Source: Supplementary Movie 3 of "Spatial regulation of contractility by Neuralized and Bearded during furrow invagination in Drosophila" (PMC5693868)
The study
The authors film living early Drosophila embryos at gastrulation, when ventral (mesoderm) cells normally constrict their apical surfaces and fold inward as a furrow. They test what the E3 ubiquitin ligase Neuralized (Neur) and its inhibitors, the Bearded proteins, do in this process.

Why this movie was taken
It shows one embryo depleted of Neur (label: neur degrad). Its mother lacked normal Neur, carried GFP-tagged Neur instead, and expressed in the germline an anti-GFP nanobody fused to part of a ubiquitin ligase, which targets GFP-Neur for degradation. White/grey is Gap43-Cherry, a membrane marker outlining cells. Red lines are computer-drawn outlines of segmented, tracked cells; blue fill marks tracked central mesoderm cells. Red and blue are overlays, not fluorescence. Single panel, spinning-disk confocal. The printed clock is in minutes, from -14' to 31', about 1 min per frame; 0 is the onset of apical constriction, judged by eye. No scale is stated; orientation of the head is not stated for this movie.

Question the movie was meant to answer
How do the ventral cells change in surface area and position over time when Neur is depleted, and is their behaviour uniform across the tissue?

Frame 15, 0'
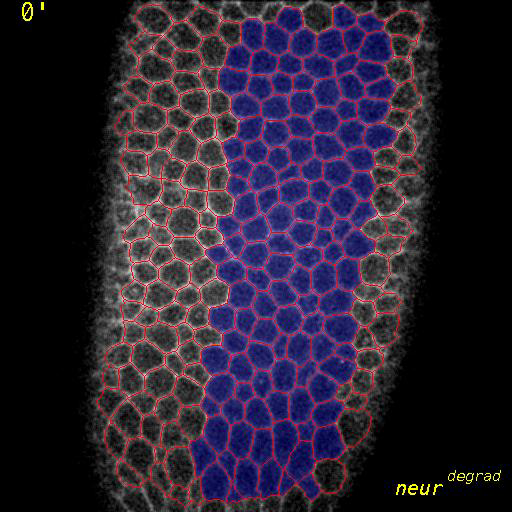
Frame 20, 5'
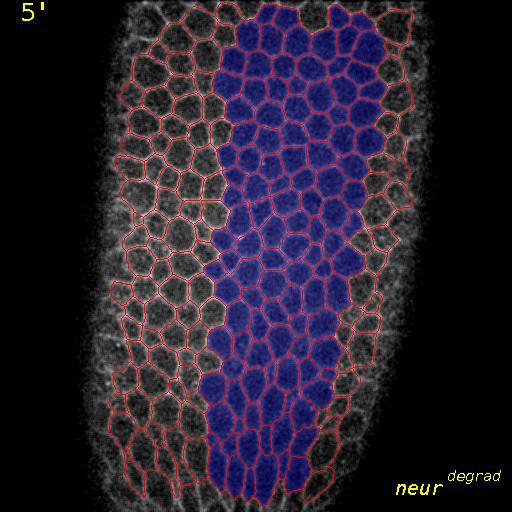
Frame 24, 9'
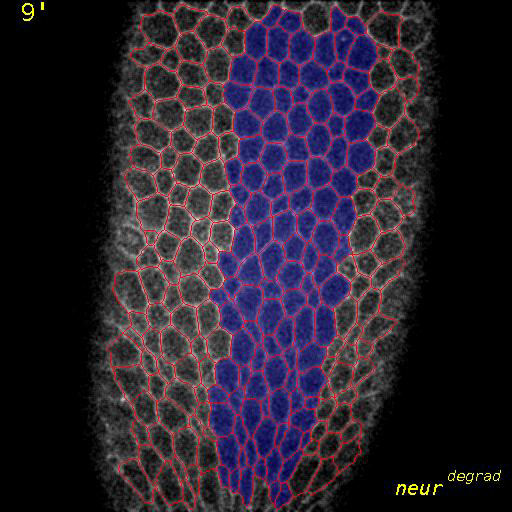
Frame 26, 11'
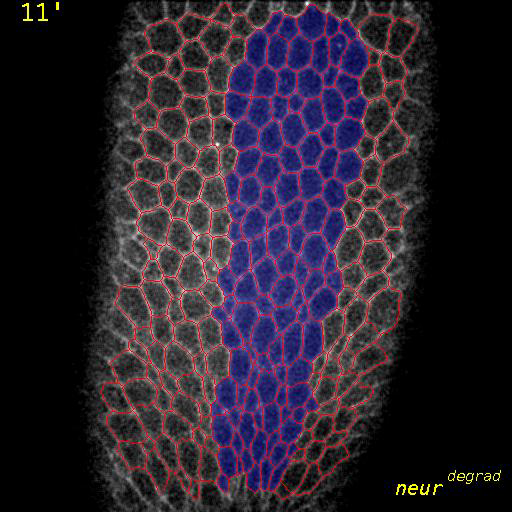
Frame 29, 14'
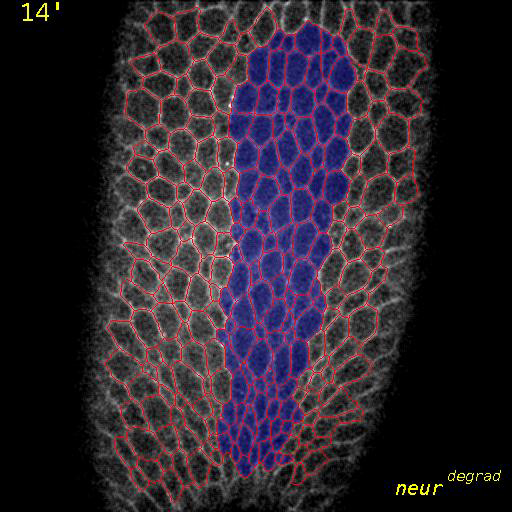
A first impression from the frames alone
The cells stretched most along the axis later become the smallest and most evenly constricted. Seen: from about -3' to 7' cells at this end are drawn out along the axis. Cells just beyond the band look like thin streaks by 1-2'. From 11' to 19' the same region becomes a fairly even field of tiny apices, while the far end keeps broad, mixed apices. Known: applied strain can promote apical myosin recruitment in fly mesoderm. Inference: stretch may have triggered or synchronised contractility that is otherwise weak without Neur. If so, external pull could partly compensate for Neur loss. Alternatives are a position-dependent start of constriction, crowding during recoil, and foreshortening on the curved end.

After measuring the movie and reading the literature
Early stretch does not make cells constrict sooner
In one fly embryo low in Neuralized, cells at one end of the ventral band lengthen and shrink first, but most of the longest cells leave the tracked field before the even patch of tiny cells appears, and stretched cells did not start shrinking earlier than unstretched cells at the same position.

The key test, removing the pull or imaging myosin in this embryo, cannot be done with these movies. What can be tested is whether stretch predicts constriction.

The first reader saw ventral cells at one end of a Neur-depleted embryo drawn out along the axis, then an even field of tiny apices there, and suggested that stretch had triggered weak contractility. I tracked 119 blue cells.

Part of this is real. The bottom fifth lengthened from 27 to 36 px by 3' while the top stayed near 28. Shrinkage runs from bottom to top: 70% of starting area at about 5' in the bottom fifth (11 of 24 cells followed) and 15' at the top (16 of 24).

The cells are mostly not the same ones. Of the 20 most elongated at 6', 7 are still tracked at 19', and the 12 tiny cells traced back began higher up. Evenness partly follows from being small, since the second fifth matches it at equal area, although two other fifths do not. Tissue keeps moving towards that end, so there is no recoil.

Stretch did not bring constriction forward. Among cells not yet shrinking, and counting lost cells as censored, more stretch at 0' went with later onset (hazard ratio 0.56, n=85). The effect is gone by 6' (1.04, n=66). Across five embryos, stretch went with later onset in two (neurdegrad, sna>BrdR), no significant overall effect in three, and earlier onset in none. Some results lean the other way: stretched cells reach a faster maximum rate, one lagged test favours the trigger, and simple correlations in the lower region are weak.

Genotypes separate stretch from order. Wild type shrinks bottom-first with almost no pre-stretch. sna>BrdR, which also inhibits Neur, stretches most at the bottom, yet those cells stay large. These are single embryos.

The simplest account, which is inference, is passive stretching of slow cells by tissue flow and constricting neighbours, laid over an independent axial order. That order may be partly optical: one basal section was segmented, and an in toto study found uniform constriction along the axis.

The paper shows this experiment (Fig. 3e,f), its delays and mean curves (Supplementary Fig. 1) and a dorsoventral profile (Supplementary Fig. 4), but not the axial one. The nearest paper already describes mixed cell sizes and passive expansion when the furrow is delayed. What is left is a small axial measurement in one embryo.

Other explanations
1. Section-depth artefact giving the end-first order (about 35%, can coexist). FOR: a single basal confocal section was segmented, so a plane through a curved embryo may cut ends more apically; an in toto study found constriction uniform along the axis. AGAINST: no such gradient in Brd; reversed in sna>BrdR. Untestable without the z-stack.

2. In-plane foreshortening alone (about 10%). Half-width falls at most about 0.27 px per px by y=440, so under about 5% if round in section. It would shorten cells axially, whereas they lengthen. Could matter beyond y about 480.

3. Stretch triggers or synchronises contractility (about 5-8%). FOR: end sequence; faster maximum rate; one of five lagged tests; mechanical induction known in sna embryos. AGAINST: earlier onset in 0 of 5 embryos, sna>BrdR, wild type. Tension not visible as single-cell strain is not excluded.

4. Crowding during recoil (under 5%): no recoil measured.

5. Identity error when reading stills: shown in part (7 of 20 most elongated cells remain).

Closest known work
Nearest: PMC8284804 (opened): tension-feedback model and constriction chains in the ventral furrow; delayed invagination gives strongly mixed cell sizes as constricting cells make others expand. Same: mixed sizes and passive stretching. Differs: stress, not strain, promotes constriction; no Neur. Left as new here: only the axial order and per-cell strain measurement in one Neur-depleted embryo.

PMC5264015 (opened): imposed deformation rescues myosin and constriction in sna embryos; mesoderm folding stretches and activates posterior endoderm. Same: the proposed trigger. Differs: imposed force, different mutant, myosin measured.

PMC4636290 (opened): axial cell elongation graded towards the posterior, from endoderm invagination. Differs: ectoderm, mesoderm excluded.

PMC9187723 (opened): furrow anchored at polar caps, forming first mid-embryo although constriction is uniform along the axis. Differs from the end-first order here.

PMC7054018 (opened): review; anisotropic tension leaves midline cells elongated along the axis.

PMC5693868: source paper (opened).

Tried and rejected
My earlier statement that stretched cells start later in all five embryos is withdrawn. It used strain at 0' without removing cells already shrinking and dropped cells lost before onset (partial rho 0.38-0.58 in all five). With both corrected the effect remains in 2 of 5. Loss at the curved edge may still be non-random. The first tracker failed at frames 23-25 on a sideways jump; a global-shift search raised cells traced from frame 9 to 34 from 22 to 75. Peak strain up to onset was not relied on because its window grows with onset. Image correlation after frame 31 is dominated by the static label. A check returned nothing and was redone. Panels of Supplementary Movie 1 were enlarged 1.28 times; late tracks there are incomplete. About 50 strata were fitted in a check without correction for multiple tests.

